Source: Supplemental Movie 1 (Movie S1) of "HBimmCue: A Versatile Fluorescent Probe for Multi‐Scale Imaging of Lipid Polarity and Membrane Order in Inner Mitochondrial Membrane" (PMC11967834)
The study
The authors introduce HBimmCue, a near-infrared fluorescent probe designed to target the inner mitochondrial membrane, and test it as a label and as a reporter of the membrane's lipid environment in cells, neurons, oocytes and embryos.

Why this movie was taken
It is part of the basic testing of the probe as a live-cell label, comparing it with a commercial dye under long time-lapse confocal imaging. The cells are living COS-7 cells with no drug treatment described. Left panel: cells labelled with HBimmCue. Right panel: different cells labelled with MitoTracker Deep Red, a commercial mitochondrial dye. Both are shown in grey, brighter meaning more dye signal. Each panel has its own clock, apparently minutes:seconds, starting at 00:00; in the last frame the left reads 20:30 and the right 03:30, and the reason for the difference is not stated. The interval between frames and the scale bar length are not given.

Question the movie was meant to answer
How do the brightness and location of each dye's signal behave during repeated imaging?

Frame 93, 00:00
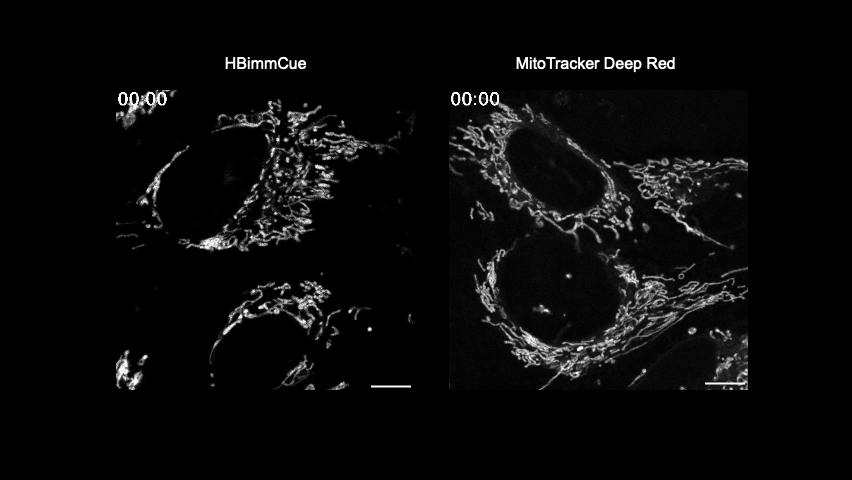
Living COS-7 cells hold their mitochondria as a network of tubules that microtubule motors carry and that fission and fusion constantly remodel. Inside each tubule, the respiratory chain pumps protons across the folded inner membrane, leaving the matrix side negative. From other work, this voltage draws in cationic MitoTracker Deep Red, some of which then binds protein thiols. HBimmCue is designed to sit in the inner membrane itself, where its emission should depend on lipid polarity as well as dye amount. Repeated illumination now tests both dyes: bleaching would dim the tubules in place, whereas light-driven oxidative damage could depolarize or fragment the mitochondria and release dye into the cytosol.

At the start, both sets of cells keep their dye concentrated in mitochondria, which crowd around unlabelled nuclei and extend outward as distinct threads. The HBimmCue cells have many short, curved tubules beside the nucleus, while the lower MitoTracker cell has long, roughly parallel ones, probably aligned along microtubules. The upper MitoTracker cell already contains some rounded and ring-shaped mitochondria, perhaps from mild stress or normal variation, so these cannot be blamed on the filmed exposure. The MitoTracker cells also show a faint cytoplasmic haze and a few bright spots over one nucleus, whose identity is unclear.

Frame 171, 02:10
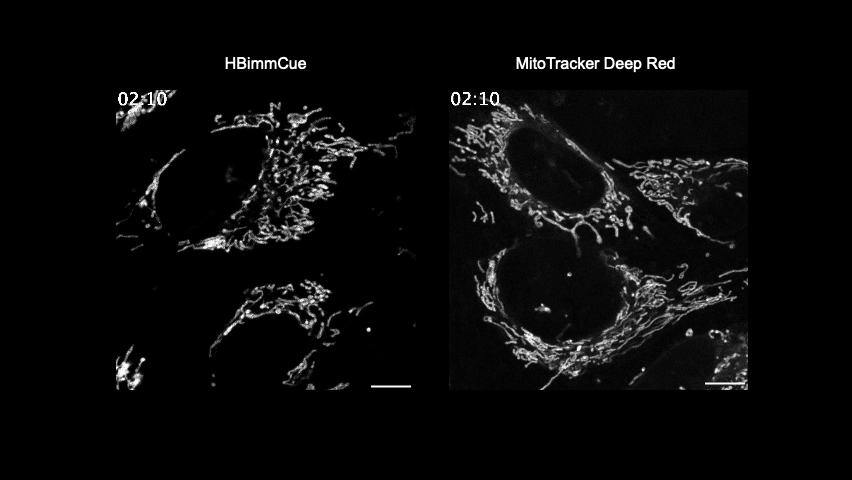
Both sets of cells keep their mitochondrial networks moving through the first two minutes of imaging. In the upper HBimmCue cell, tubules along the upper nuclear edge shift and straighten, one near the cell margin reaches further outward, and a thin tip emerges from the dense cluster below the nucleus. In the MitoTracker cells, a forked tubule between the two nuclei becomes clearer, probably by moving or by tilting into the focal plane. Kinesin and dynein pulling along microtubules probably drive these gradual shifts, which would require ATP. Individual fission or fusion events cannot be separated from tubules crossing or leaving focus.

Neither dye dims obviously or spills into the cytosol, and the tubules do not break up widely. This argues against early mass depolarization, though MitoTracker's thiol binding could hide a modest voltage loss. Faint threads now visible over some nuclei are probably mitochondria above or below them, rather than dye entering the nuclei.

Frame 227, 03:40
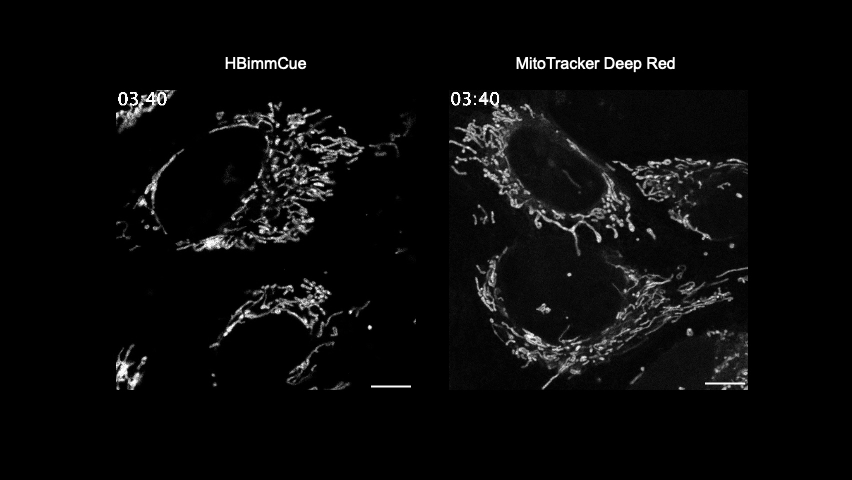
Both sets of cells keep tubular mitochondrial networks, and local remodelling continues without collapse, although shape alone cannot show that the inner membranes are still polarized. In the upper HBimmCue cell, the thread reaching toward the cell margin loses its link to the perinuclear network, leaving an isolated outer piece. Fission could do this, but so could retraction or the middle section leaving focus. The forked MitoTracker-labelled tubule keeps its branch points, so it is probably a stable junction rather than a chance crossing.

In the MitoTracker cells, threads over the upper nucleus and the fork's stem sharpen while tubules at the edge of the right-hand neighbour thin out or vanish. A slight upward shift of the focal plane, or of the cells relative to it, would explain both, so these losses need not mean damage. HBimmCue stays in mitochondria with little visible dimming. MitoTracker weakens slightly in the lower cell, and a first faint haze rises over the upper nucleus while the cell-free background stays level. That could be the first dye leaving mitochondria, but the change is small and focus may contribute.

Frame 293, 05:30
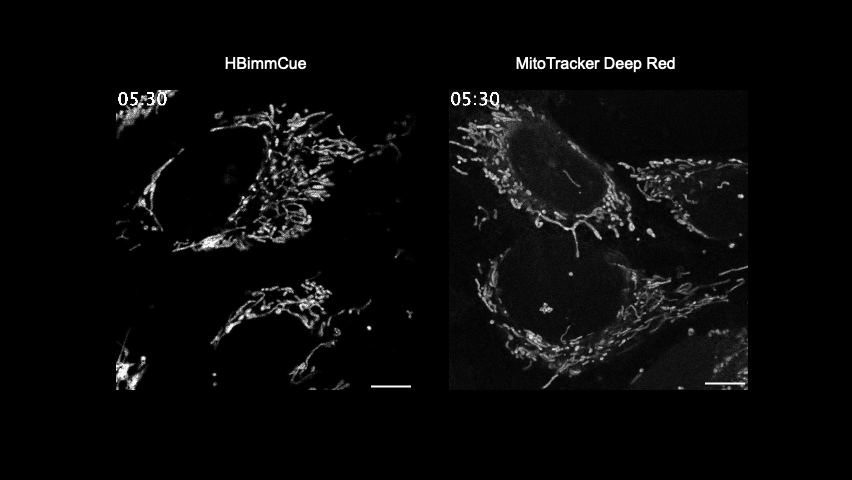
The MitoTracker-labelled mitochondria are now losing signal while haze builds around them, most clearly over the upper cell's nucleus and in the lower-right neighbour. The fork and the thread over that nucleus stay sharp, so a focal shift is a weaker explanation than it was earlier, and the unchanged cell-free background argues against contrast rescaling. The upper cell's summed signal barely changes as its haze grows, which favours dye moving out of partly depolarized mitochondria over bleaching. The lower cell loses overall signal as well, so bleaching or focus may add there. Its long, parallel tubules are breaking into shorter pieces, and small round mitochondria stand out beside the upper nucleus, consistent with light-driven fragmentation or swelling. The fork persists, so not every tubule is affected.

HBimmCue stays bright in mitochondria with no comparable haze, although its panel is cut to black outside mitochondria, so weak haze would not show. In the upper cell, the lower perinuclear cluster curves into a looser fan, and the tip of the thread along the left nuclear edge separates across a widening gap, a candidate for fission. A thin thread also reaches up from the lower-left cell. Motor-driven transport probably continues, but this does not measure membrane voltage.

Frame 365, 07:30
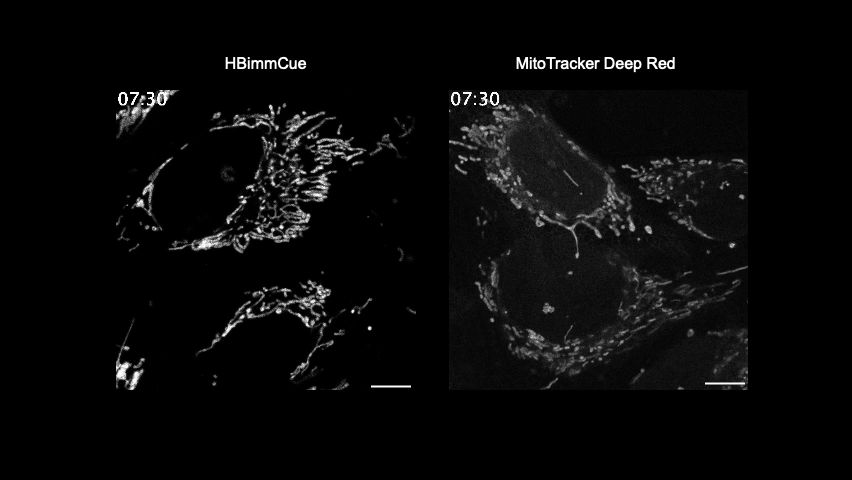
The MitoTracker-labelled mitochondria keep losing signal, most clearly in the lower cell, whose mitochondrial contrast drops by roughly another quarter. Its once long tubules are now mostly short segments, with longer threads left mainly in the extension beside the nucleus. Haze over the upper nucleus keeps climbing rather than holding, and a very faint mesh begins to show beside the fork. The upper cell's summed signal stays nearly level, so dye leaving partly depolarized mitochondria fits it better than bleaching alone; voltage is not measured. The fork endures with its stem now curved, so some tubules keep their shape.

HBimmCue stays bright in mitochondria whose network is still active. Along the left nuclear edge of the upper cell, the separated tip moves further away and stays in focus, strengthening fission over a dip out of the plane. Below the nucleus, a tubule bows out into a lasting hairpin, while others in the cluster line up pointing outward, probably under motor pull. A faint patch over this nucleus sharpens, perhaps an overlying mitochondrion or weak nucleolar binding.

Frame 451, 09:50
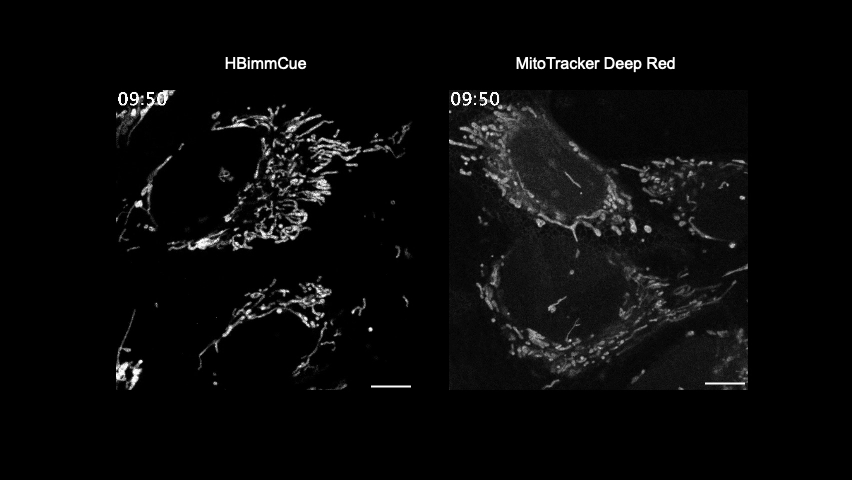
The MitoTracker-labelled cells carry still shorter, plumper mitochondria, especially the rounded bodies at the upper nucleus's lower end. Mild swelling and fragmentation from light-driven oxidative damage would fit. Haze over the upper nucleus keeps rising, a round spot begins to stand out within it, probably a nucleolus, and a lace-like mesh, probably endoplasmic reticulum, becomes clear around the fork. At about 08:50 the fork's stem breaks midway: a stub stays on the arms and the detached tip stays nearly in place, shrinking to a compact body. That makes fission likelier than retraction, though the middle could have left the plane. Signal dips around 09:20 and returns in all the cells together, so that step was probably focus. Over the lower nucleus, the bright cluster of unclear identity extends into a short thread, making a mitochondrion more likely.

HBimmCue stays bright and mitochondrial. The upper cell's hairpin folds back into the cluster, while its outer thread sharpens and appears to rejoin the network, by fusion or a return to focus. The separated tip at the left nuclear edge stays apart, supporting fission. The nuclear patch resolves into a small curl, favouring a mitochondrion above or below the nucleus.

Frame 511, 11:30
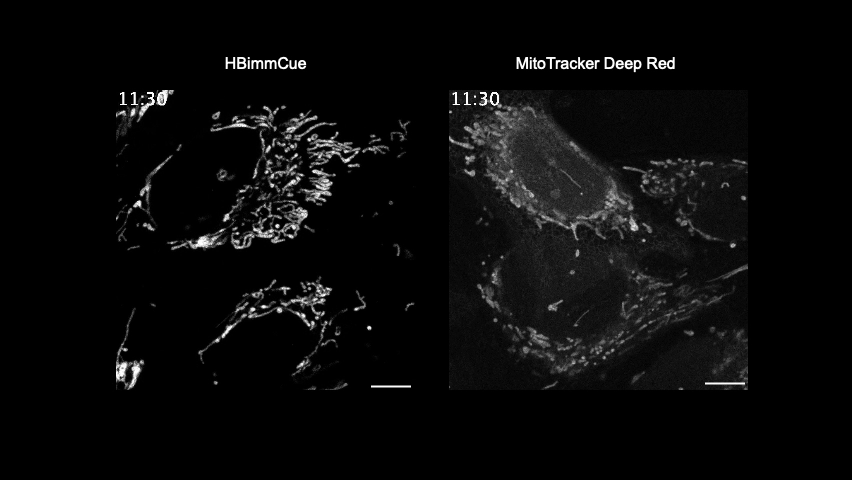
The MitoTracker-labelled upper cell is now losing the contrast between mitochondria and cytoplasm. Its haze builds steadily through the interval, while the rounded bodies below its nucleus merge into a less distinct cluster. The round spot inside the nucleus strengthens, probably a nucleolus binding free cationic dye, and the surrounding mesh sharpens. The cell's summed signal grows even as its mitochondria dim, which bleaching cannot produce and the steady cell-free background does not allow as rescaling. Dye released from partly depolarized mitochondria could do it, because related cationic dyes quench themselves when concentrated (PMC12700901) and would brighten on dilution. The lower cell's tubules dim and look more beaded with much less haze, so bleaching or focus may matter more there.

HBimmCue remains in bright mitochondria, with no matching cytosolic haze, although the lower cell is somewhat dimmer. In the upper cell, the lower perinuclear cluster reorganizes into loops and ring-like outlines, probably through tubule bending and contacts, with fusion possible. The curl over the nucleus tightens into a ring. The outer thread breaks into pieces again, so fusion is doubtful there, while the left-edge tip stays apart. In the brightly labelled cell at the upper left, a tangled region has given way to smooth, plump bodies, perhaps swelling or a change of focus.

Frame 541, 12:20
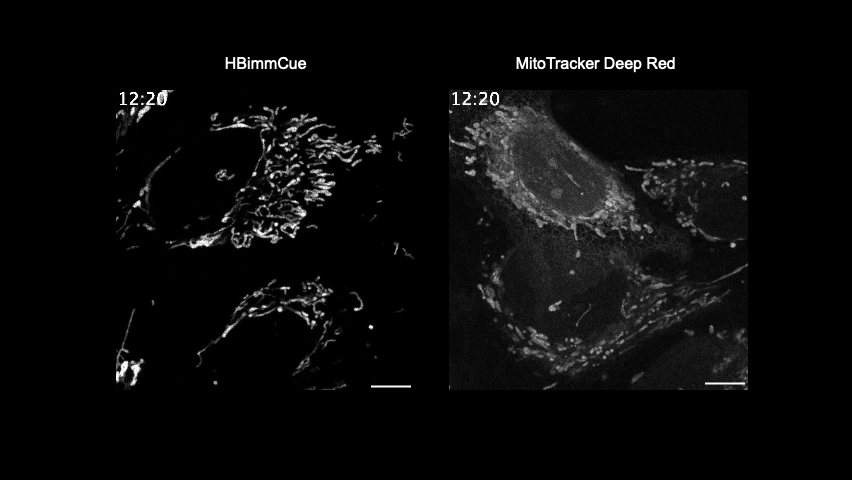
The MitoTracker-labelled upper cell is spreading dye beyond its mitochondria faster than before: haze over its nucleus rises by about a quarter in fifty seconds. The fine polygonal mesh around its lower margin strengthens; its lace-like form suggests peripheral endoplasmic reticulum, where lipophilic cationic dye freed by partial depolarization could partition. The round nuclear spot strengthens too, and a fainter one near the overlying thread, present since early on, persists, supporting nucleolar binding, while perinuclear mitochondria blend further into the haze. The thread over the nucleus shortens and swells near its upper end, perhaps from early beading or a tilt out of focus. The fork's arms persist, and the lower cell keeps short, plump mitochondria.

HBimmCue stays in bright mitochondria, with no comparable reticulum or nuclear haze. In the upper cell's lower cluster, one loop opens into outward-pointing tubules, so it was probably a transient bend or contact, while a clear ring takes shape at the cluster's outer end. A lower-cell tubule bends into a hook, consistent with continued motor pull. In the bright cell at the lower left, the formerly tangled network now appears as separate plump bodies, so local swelling may occur while the dye stays put.

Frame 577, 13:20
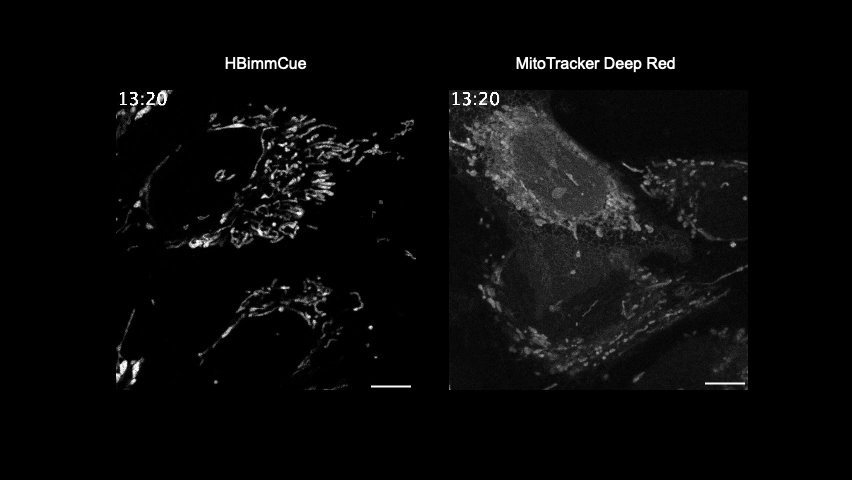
The MitoTracker-labelled upper cell keeps losing the distinction between its mitochondria and the rest of the cytoplasm. Soon after 12:20, mitochondrial contrast drops by about a fifth in every cell within some twenty seconds, so a shared cause such as focus probably adds to the loss. Haze over the upper nucleus rises more slowly and begins to level off, while the nuclear spot enlarges, consistent with dye from partly depolarized mitochondria still filling a nucleolus. The fine mesh remains at the lower margin, supporting labelling of another membrane such as the endoplasmic reticulum. In the lower cell, the cluster over the nucleus fades while the nearby thread persists, so local movement out of focus is likelier than general dye loss. Short, separate mitochondria remain lined up along that cell's edge, probably on microtubules.

HBimmCue stays mitochondrial, but its bright tubules dim late in the interval, by about a sixth in the upper main cell and a quarter in the lower. Without visible cytosolic haze, defocus or bleaching fits better than dye release. The upper cell's outer tubules stretch toward the detached peripheral piece, almost closing the gap, while small fragments beyond the network shift position. Transport therefore probably continues, but fusion is not established.

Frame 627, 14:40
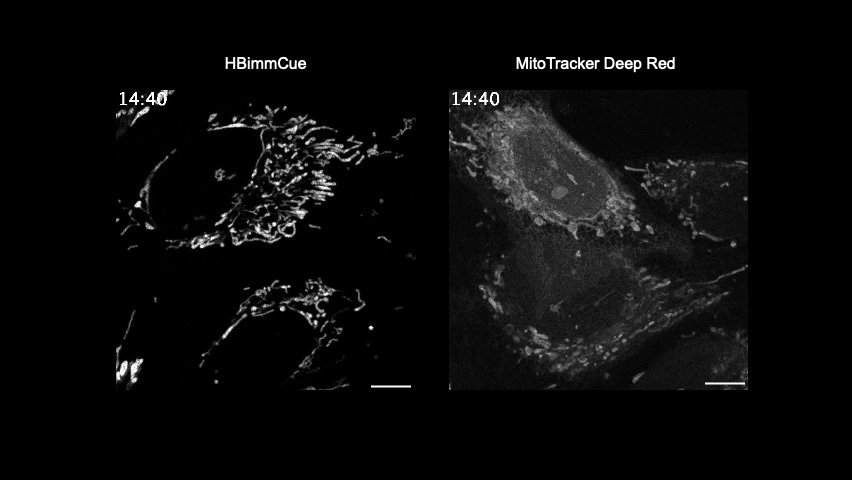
HBimmCue-labelled mitochondria keep remodelling and look at least as bright as they did at 12:20. Bleached dye would not recover, so the dimming in my last note was more likely defocus, although the lower cell remains dimmer than at the start. In the upper cell, separate loops along the lower edge of the perinuclear cluster draw into a nearly continuous, scalloped tubule running to the ring. End-to-end fusion could produce it, but so could tubules touching or sliding into the same plane. The gap in the thread along the left nuclear edge narrows. The curl over the nucleus loses much of its tail and fades, probably by tilting out of focus. Dye still does not visibly enter the cytosol.

The MitoTracker-labelled cells are no longer changing together. In the upper cell, haze has levelled off and mitochondrial contrast holds. In the lower cell, plump mitochondria along the lower-left edge stay distinct, but those in the extension beside the nucleus fade as diffuse signal rises around them and, slightly, over the nucleus. Dye release may therefore be starting there after a delay. The upper cell's nuclear spot looks rounder and larger, still consistent with nucleolar binding, and the thread over that nucleus shortens to a small remnant.

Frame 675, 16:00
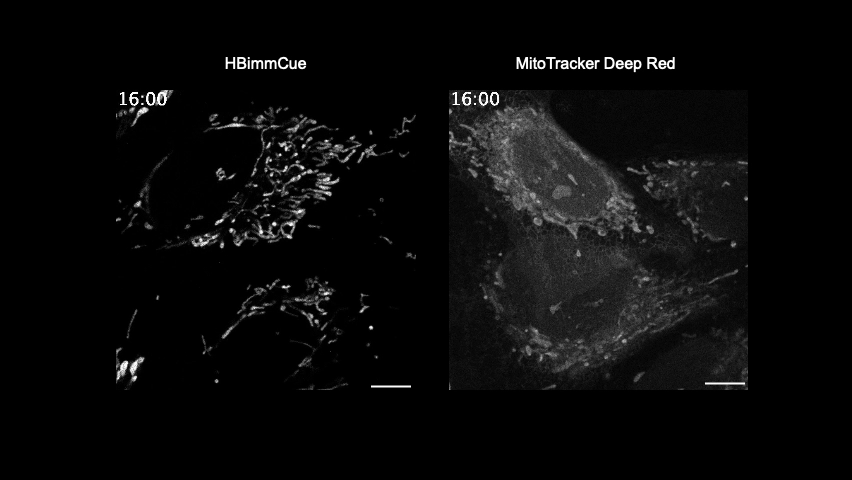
The MitoTracker-labelled lower cell is now losing the contrast between its mitochondria and cytoplasm, as the upper cell did earlier. Its short, aligned mitochondria fade into softer threads while haze rises through its cytoplasm and over its own nucleus. Its summed signal rises too, so dye release from partly depolarized mitochondria fits better than bleaching. The mesh between the two nuclei ends at a sharp edge crossing the lower nucleus, so much of it probably belongs to the upper cell's thin margin overlapping its neighbour. In the upper cell, haze stays level, several rounded mitochondria look ring-like, probably swollen, and the large nuclear spot becomes lobed, as irregular nucleoli often are.

HBimmCue stays in mitochondria without visible cytosolic haze. In the upper cell, the ring at the outer end of the cluster is drawn into a triangle and then tightens, suggesting uneven pulling on a flexible tubule. The curl over the nucleus regains its tail, supporting a tilt through focus rather than lasting loss. Threads along the left nuclear edge dim, recover and dim again, so their late weakness is more likely focus than bleaching. The lower cell's outer hook ends as separate pieces; fission is possible but unproven.

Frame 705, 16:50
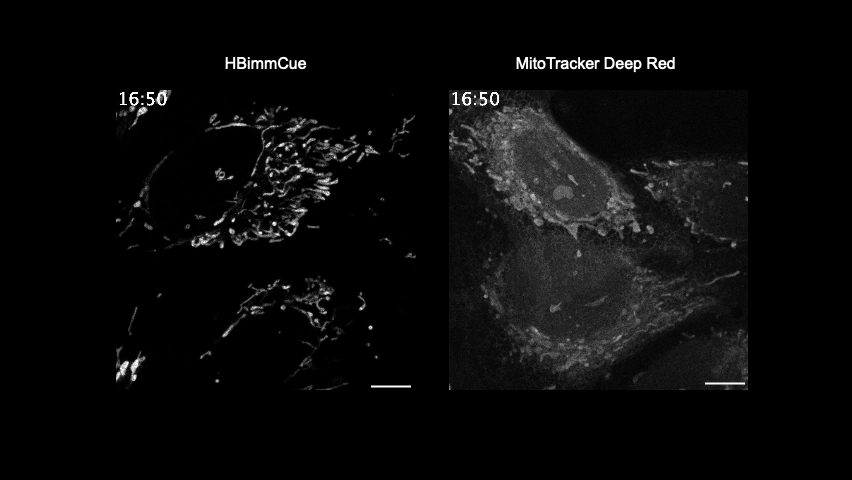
The MitoTracker-labelled lower cell now spreads dye faster than before: in fifty seconds haze over its nucleus rises by about a fifth and its cytoplasm turns grainy, while its short, plump mitochondria along the left and lower edges fade. Its summed signal keeps rising, so release from partly depolarized mitochondria fits better than bleaching. The thread over its nucleus becomes longer and clearer, so a small shift in focus or cell height probably contributes as well. The upper cell's haze stays level, and it keeps its rounded perinuclear mitochondria and lobed nuclear spot, whose stable shape still fits a nucleolus.

HBimmCue remains mitochondrial, with no visible cytosolic haze. In the upper cell, the scalloped lower tubule breaks into shorter pieces, so the earlier end-to-end fusion I considered looks less likely than temporary contact or alignment. The ring at its outer end persists, changing from a blunt polygon to a rounded wedge, so it is probably a closed or tightly folded tubule. The curl over the nucleus rounds into a small ring. Some lower-cell tubules thin or vanish while others near its right side lengthen, consistent with movement through the focal plane. In the bright cell at the upper left, one mitochondrion is now a bulb with a thin tail, perhaps swollen.

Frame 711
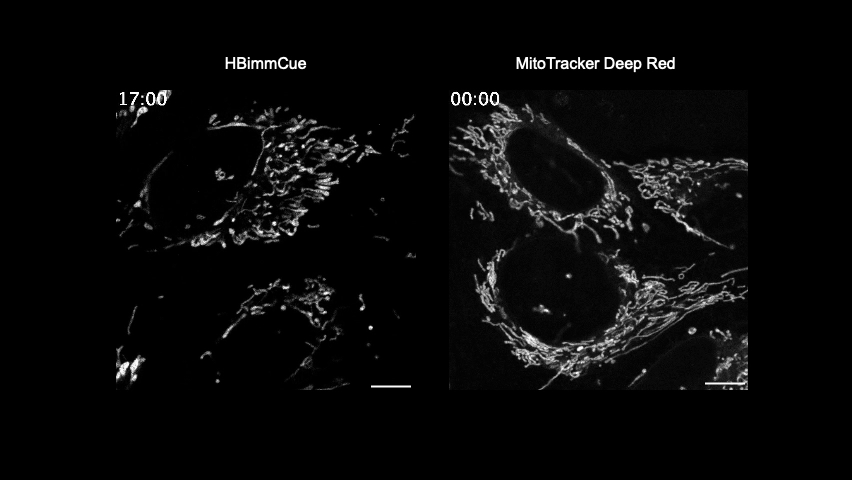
The MitoTracker-labelled cells have not recovered: their recording restarts at 00:00 after 16:50, repeating the opening images, which accounts for the two panels' different clocks from here on. Sharp tubules, dark nuclei and clear cytoplasm are therefore the starting state again, not repolarization or refusion.

The jump does set the end state directly against the beginning. By 16:50 slender tubules had given way to shorter, swollen bodies, the fork between the nuclei had shrunk to a stubby triangle, and dye marked the nucleoplasm, a probable nucleolus and an endoplasmic reticulum-like mesh. All the cells in view changed, so focus alone cannot explain the total. Nor can bleaching: the signal summed over the field ended nearly a third above its starting level, with diffuse signal almost tripled. Light-driven damage with partial depolarization and dye release fits best, although voltage was not measured. In COS-7 cells with the related MitoTracker Red, intense imaging likewise produced a reticular background, then swelling and rounding (PMC8161535).

Over these ten seconds, the HBimmCue cells barely change: the signal stays bright and mitochondrial, the curl over the nucleus persists, and tubules shift only slightly.

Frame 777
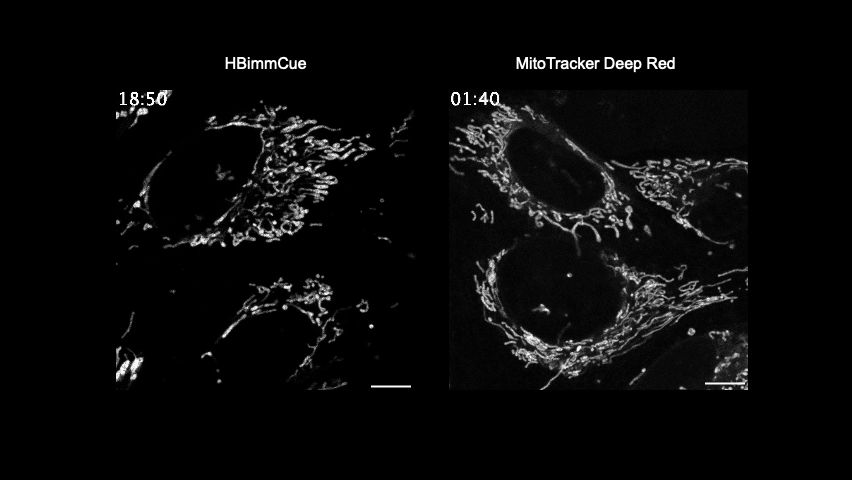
The HBimmCue-labelled mitochondria keep their dye and keep remodelling nearly nineteen minutes in. Their signal falls by about a quarter to a third around 17:40 and then returns beyond its 17:00 level by 18:50, which bleaching could not do, so focus changes are the likelier cause. In the upper cell, the curl over the nucleus holds its signal until about 18:30, then blurs and fades along with small bodies over the lower nuclear edge, just as the thread along the left nuclear edge brightens. These opposite changes suggest that the focal plane shifted relative to the cell, not that mitochondria were lost. The ring at the outer end of the lower cluster persists and gains a crossing strand, perhaps a fold or an overlying tubule. In the lower cell, tubules along the nucleus and its right side look longer and more continuous, but focus could explain this as readily as fusion.

The MitoTracker-labelled cells are replaying their first 100 seconds, with dye still in sharp tubules, so they add no late-exposure comparison.

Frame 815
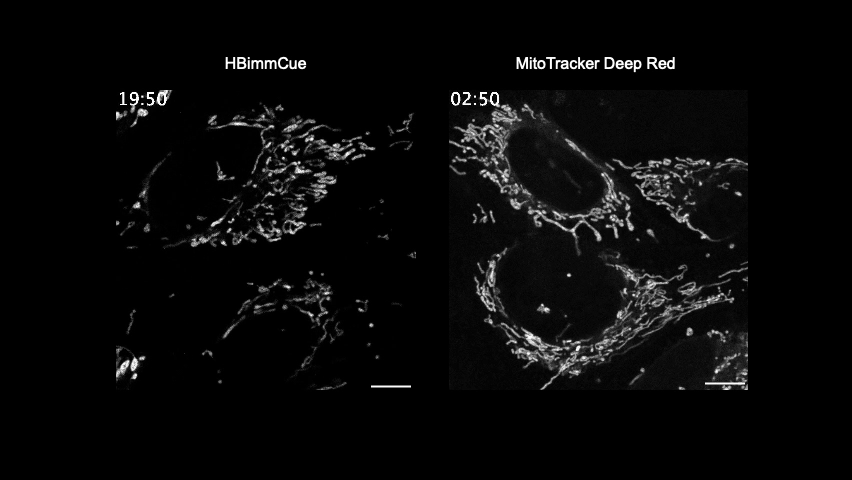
The HBimmCue-labelled mitochondria still hold their dye and keep moving, though signal weakens over this minute, by about a sixth in the upper main cell and two-fifths in the lower. In the upper cell, the left nuclear-edge thread and the tubules along the nucleus's lower right margin thin gradually. Meanwhile the curl over the nucleus sharpens and by about 19:20 extends an upright arm that persists. That reverses the previous interval's pattern, supporting a focal plane drifting back relative to the cells. Some bleaching could be added, since dimming is fairly widespread and has not yet recovered, but no visible cytosolic or nuclear haze suggests dye release.

Most ring-like outlines in the lower perinuclear cluster last through the minute, so they are more than momentary crossings, though closed rings and tightly bent tubules look alike here. A small isolated mitochondrion between the two cells changes angle and shifts slightly, probably by transport or jostling.

The replayed early MitoTracker frames still add no late-exposure comparison.

